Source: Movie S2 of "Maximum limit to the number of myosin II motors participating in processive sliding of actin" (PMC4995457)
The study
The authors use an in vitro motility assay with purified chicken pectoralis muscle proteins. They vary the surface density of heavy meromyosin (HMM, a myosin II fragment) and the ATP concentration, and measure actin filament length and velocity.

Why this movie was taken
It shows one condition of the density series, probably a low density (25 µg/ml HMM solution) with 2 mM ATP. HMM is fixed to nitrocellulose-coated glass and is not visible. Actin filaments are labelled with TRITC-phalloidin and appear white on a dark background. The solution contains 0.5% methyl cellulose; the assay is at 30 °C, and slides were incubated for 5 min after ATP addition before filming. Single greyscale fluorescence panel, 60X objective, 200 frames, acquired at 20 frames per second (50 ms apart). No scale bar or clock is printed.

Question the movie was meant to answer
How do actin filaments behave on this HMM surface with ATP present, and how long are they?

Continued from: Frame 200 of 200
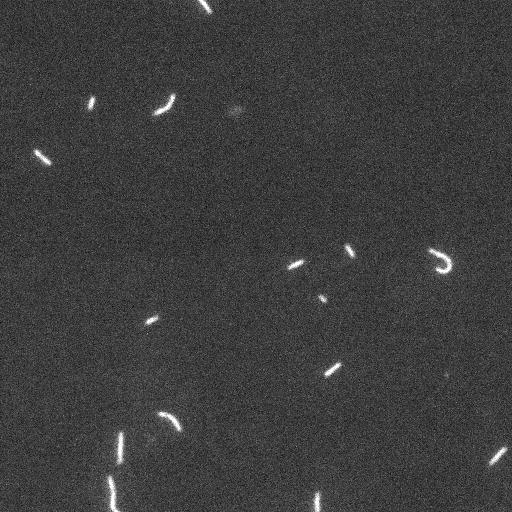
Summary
Heavy meromyosin heads fixed to the glass use ATP to pull actin filaments along. Each head binds, strokes and lets go, so sliding depends on which active or slow-releasing heads lie under a filament. From 0 to 3 s a minority of filaments slid, some stop-and-go. The upper-right filament only crept until 2.5 s, then ran; a lone short one ran in bursts until 3 s, then stayed held. The longer filament from the left edge stalled from about 3.6 s and was moving again by 4.8 s. From about 5 s two, and from 7 s three, longer filaments glided at similar but shifting speeds, leading ends steering and bodies following. At about 8.9 s two met side-on, looked briefly branched and separated intact by 9.25 s. One then stalled and bowed. Throughout, most others stayed held: the hook pinned, short ones turning in place and often keeping each new angle. No filament visibly broke or joined.

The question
Partly. Behaviour is clear: a few filaments slide at changing speeds, while most of about fifteen are held or pivot (frames 28, 101–111, 150 and 195). Filaments range from the tiny central one to the hook, roughly seven times longer. Most held ones are short, and the late gliders are two to four times the length of the common short ones (frames 157 and 200). Without a scale bar I cannot give micrometres or true speeds. Whether motors shortened the filaments is not answered: filming began five minutes after ATP, and no break is visible. The study's breakage movie shows what one looks like: a bent filament gives off a separate piece with about a fifth of its fluorescence. Here the free gliders keep their length. The other whole-field movies, listed as higher density or low ATP, contain shorter filaments, and more of them move, which fits this being the low-density film if magnification is the same. A cause still needs a no-ATP control and filming from ATP addition.

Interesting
1. Holds last from about 0.15 s (frames 159–162) to over a second (73–95), two and a half seconds (the upper-right filament) or the whole clip (hook). This may mean several kinds of contact, including damaged heads: a slow-releasing mutant myosin mixed with muscle HMM gives similar pauses (PMC5524339). The durations are clear, the cause uncertain. Test: remove damaged heads by spinning HMM with actin and ATP, or cover them with unlabelled actin, both of which raise the moving fraction elsewhere (PMC6494787), and measure hold times.

2. Bent actin survives. The hook keeps its curve for ten seconds. The curved filament near the top straightens, bends the opposite way by 0.4 s, relaxes briefly near 2 s, then keeps its new bend. Contacts probably store bending strain below the breaking point; I am moderately sure. Test: film from ATP addition and relate curvature to breaks, with and without phalloidin stabilisation.

3. A glider whose tip met another filament's side crept until that filament slid clear, while the crossed one kept its speed (179–185). Filaments may block one another tip-to-side. This is one event, and slowing began earlier, so confidence is low. Test: score many encounters at different filament densities and methyl cellulose concentrations.

